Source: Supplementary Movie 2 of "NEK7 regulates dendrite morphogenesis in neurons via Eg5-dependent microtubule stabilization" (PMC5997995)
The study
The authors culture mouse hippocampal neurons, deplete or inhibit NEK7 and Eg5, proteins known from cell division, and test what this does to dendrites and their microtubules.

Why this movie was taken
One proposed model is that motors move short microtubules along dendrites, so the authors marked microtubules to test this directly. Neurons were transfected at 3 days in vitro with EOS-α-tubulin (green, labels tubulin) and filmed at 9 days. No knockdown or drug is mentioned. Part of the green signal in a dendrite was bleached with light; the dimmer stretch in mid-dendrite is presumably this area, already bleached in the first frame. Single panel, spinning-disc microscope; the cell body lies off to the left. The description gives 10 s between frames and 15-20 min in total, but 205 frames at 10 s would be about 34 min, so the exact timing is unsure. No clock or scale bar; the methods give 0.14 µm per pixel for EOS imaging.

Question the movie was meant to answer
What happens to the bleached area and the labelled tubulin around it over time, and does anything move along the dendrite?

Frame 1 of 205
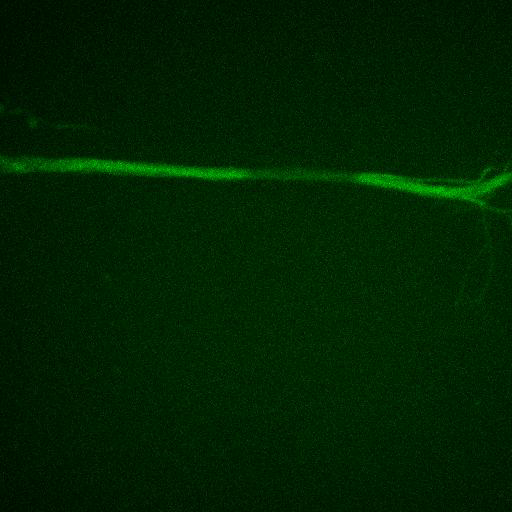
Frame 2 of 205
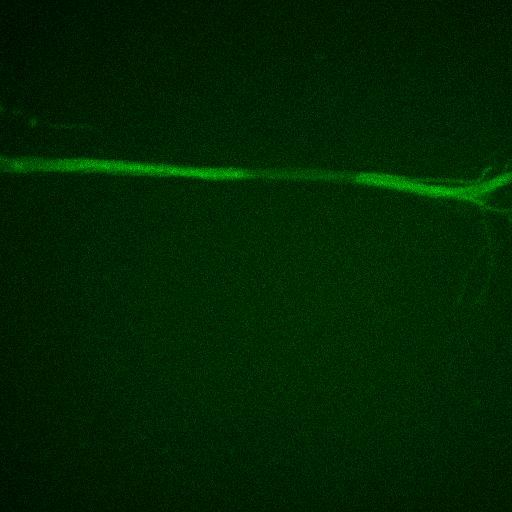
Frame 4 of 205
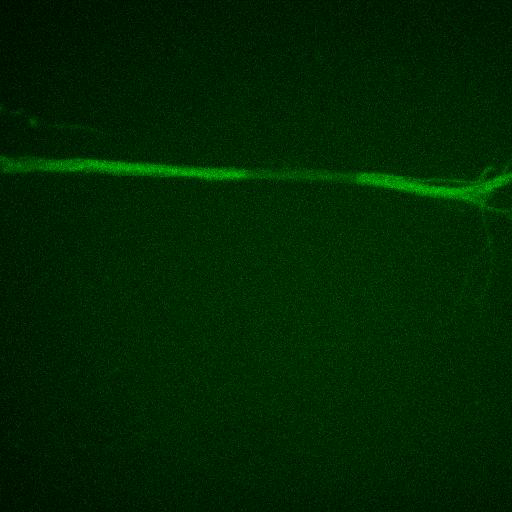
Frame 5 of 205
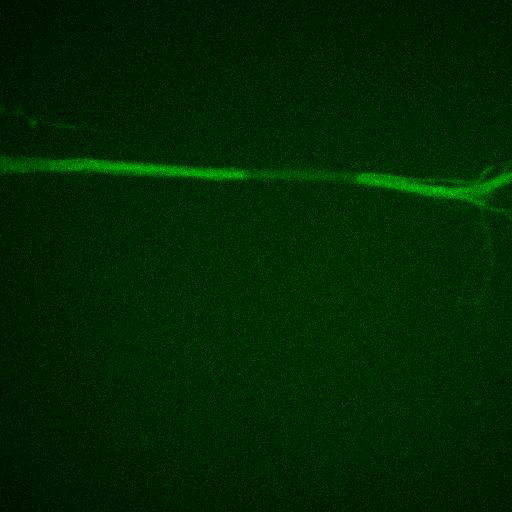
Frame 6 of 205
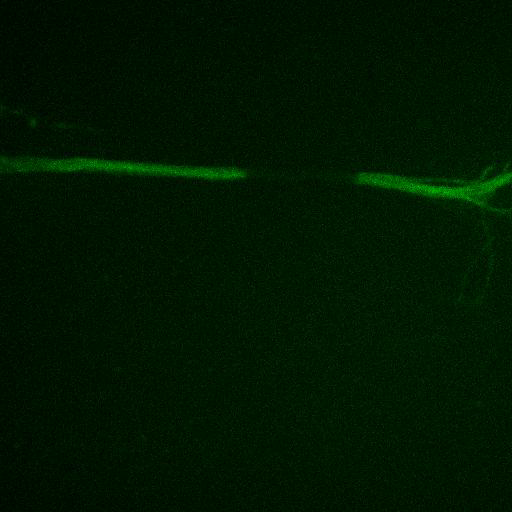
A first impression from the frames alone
After the probable second bleach, the gap returns to about the level it had before it. The notes give the pieces separately. At frame 6 the gap loses about 85% and the proximal flank about 30%, leaving the gap at about 7% of its flanks. Back-calculation (0.07 x 0.70/0.15) puts the gap in frames 1-5 at roughly a third of its flanks, or somewhat more against the less affected distal flank. It then recovers to 31-34%. If the early residue had been unbleached stable polymer, the second bleach should have lowered the plateau. A reproduced plateau suggests that the residue in frames 1-5 was already the exchangeable or reversible fraction, with about two thirds of the tubulin locked for the whole movie. The same sequence would arise if a fixed share of EOS repeatedly entered and left a dark state, so the movie cannot separate tubulin biology from photophysics. The beaded neurite looks alike in frames 1-5 and 6-8, which argues against spliced or reordered frames.

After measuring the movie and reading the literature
Twice-bleached dendrite regains its one-third tubulin signal
In the one dendrite filmed, a stretch already missing about two thirds of its labelled tubulin signal was darkened again and returned to about the same one-third level, most simply because that third is free to move and the rest is locked in microtubules, although dye switching was not tested.

The tests that would settle the cause, the same double bleach in fixed neurons and a known bleach dose, cannot be run on this movie. What is seen is one dendrite and one drop.

In that dendrite (1 of 1) the gap does return to its starting level. It stands at 0.333 of the proximal flank in frames 2-5, falls to 0.061 at frame 6, and averages 0.338 in frames 100-205. All nine measuring choices agree against the proximal flank; against the distal flank the late ratio is 4-8% higher, because that flank stays dimmer. The gap still creeps up slightly, 0.94±0.30 units per 100 frames.

My preferred reading, at about 65%, is two pools: about a third of the tubulin is mobile and refills the gap, and about two thirds sits in microtubules bleached before the film began. Gap and proximal flank lose nearly equal absolute amounts at frame 6, 19.2 and 19.0 units, and their difference stays at 41-45 units. The gap edges hold within 1-2 pixels. The lower side branches lose nothing, so the lamp did not simply dim.

Several measurements go against a clean version. The equal loss holds strictly in only 3 of 10 flank bins; near the soma and far distally the flank follows the gap only about half as strongly or less. A dark-state model with its own share in the flank fits the curves just as well, so curve shape does not rule out photophysics. Loss toward the soma is nearly flat with distance, and a simple diffusion model fits only roughly. The loss is as wide as the original signal, so width does not tell cytosol from polymer. The background of the whole field falls about 40% at frame 6.

Equal pulses on identical molecules should have left about 0.11, not 0.33. This counts against dye switching alone only if the pulses were of equal strength, which is unknown. A mixture of exchange and stray-light switching remains possible, at about 20%.

The paper uses the movie to say that tubulin polymers do not move. The passages read do not mention the second drop or the residual third. Fig. 7 shows that photoconverted EOS-tubulin keeps about 75% at 230 s, in line with a mostly fixed pool. Fast loss of free tubulin beside long-lived polymer is already described in neurons, the photoswitching warning is published, and repeated FRAP is an existing design. What is left as new is a small internal control in one dendrite.

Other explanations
(a) Mixture: exchange in the gap plus reversible switching of EOS by stray light in the flanks, about 20%. For: field-wide background drop, flat proximal loss. Against: lower branches lose nothing, distal loss falls from 24% at 3.6 µm to 7% at 13.9 µm. Not excluded.
(b) Photophysics only, the second pulse switching molecules off without destroying them, about 12%. For: mEos4b photoswitches, with two green states; the recovery curves alone cannot exclude it. Against: needs a milder second pulse than the first. If both pulses were equal and molecules identical, the second level should be about 0.33² = 0.11, not 0.33; dose is unknown, so this is conditional. Equal absolute loss would be a coincidence.
(c) A permanent bleach-resistant third, about 2%: it fell by 87% at frame 6.
(d) Early residue as unbleached stable polymer: a permanent second bleach should have lowered the level; disfavoured, and possible only under (b).
(e) Lamp, display or splice, about 1%: gap -87%, flank -29%, lower branches 0% in the same frame; noise variance falls with the mean.
(f) Dynamic microtubule turnover as part of the mobile third: the slow phase (about 5 units, about 53 frames) and the late creep could be this; not separable.

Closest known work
Nearest opened: PMC5997995 (source), same reporter in 9 DIV dendrites, immobile converted mark in Fig. 7; no repeat green bleach analysed.
PMC12718633 (opened): photoactivatable tubulin in developing rat hippocampal neurons; free tubulin expected to dissipate quickly, polymer keeps signal for two hours or more. Same two-pool logic; there microtubules slide, and there is no repeat bleach.
PMC4169462 (opened): photoswitching can make FRAP overestimate the freely diffusing part. Same caution; other proteins.
PMC10933604 (opened): two green states of mEos4b with different switching and bleaching; no tubulin.
PMC11455965 (opened): repeated FRAP in one cell; nuclear CapG.
PMC9536589 (opened): FRAP of intermediate filaments, mostly stationary.
PMC3610906, PMC5333183: search hits only, not opened. Older neuronal tubulin bleaching studies are background knowledge, not checked.
Left as new: only the repeat-bleach level in one dendrite.

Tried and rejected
Discarded: wrong trace and its saturation check, redone; wrong neurite mask, redone in a check. The beaded neurite drops about 10-17% at frame 6 and does not recover, but it moves, so it is a weak control. Withdrawn: the additive-versus-proportional RMS as a test against photophysics (a check shows the fair rival has the same form). Not relied on: the later minimum in the far distal flank (65.6 at frame 6, about 63 in frames 7-11), because raw signal rises as background returns. Brief edge lead in gap recovery at frame 6 only (4.5 vs 2.0). Cross-width test uninformative. Diffusion model only a rough fit.

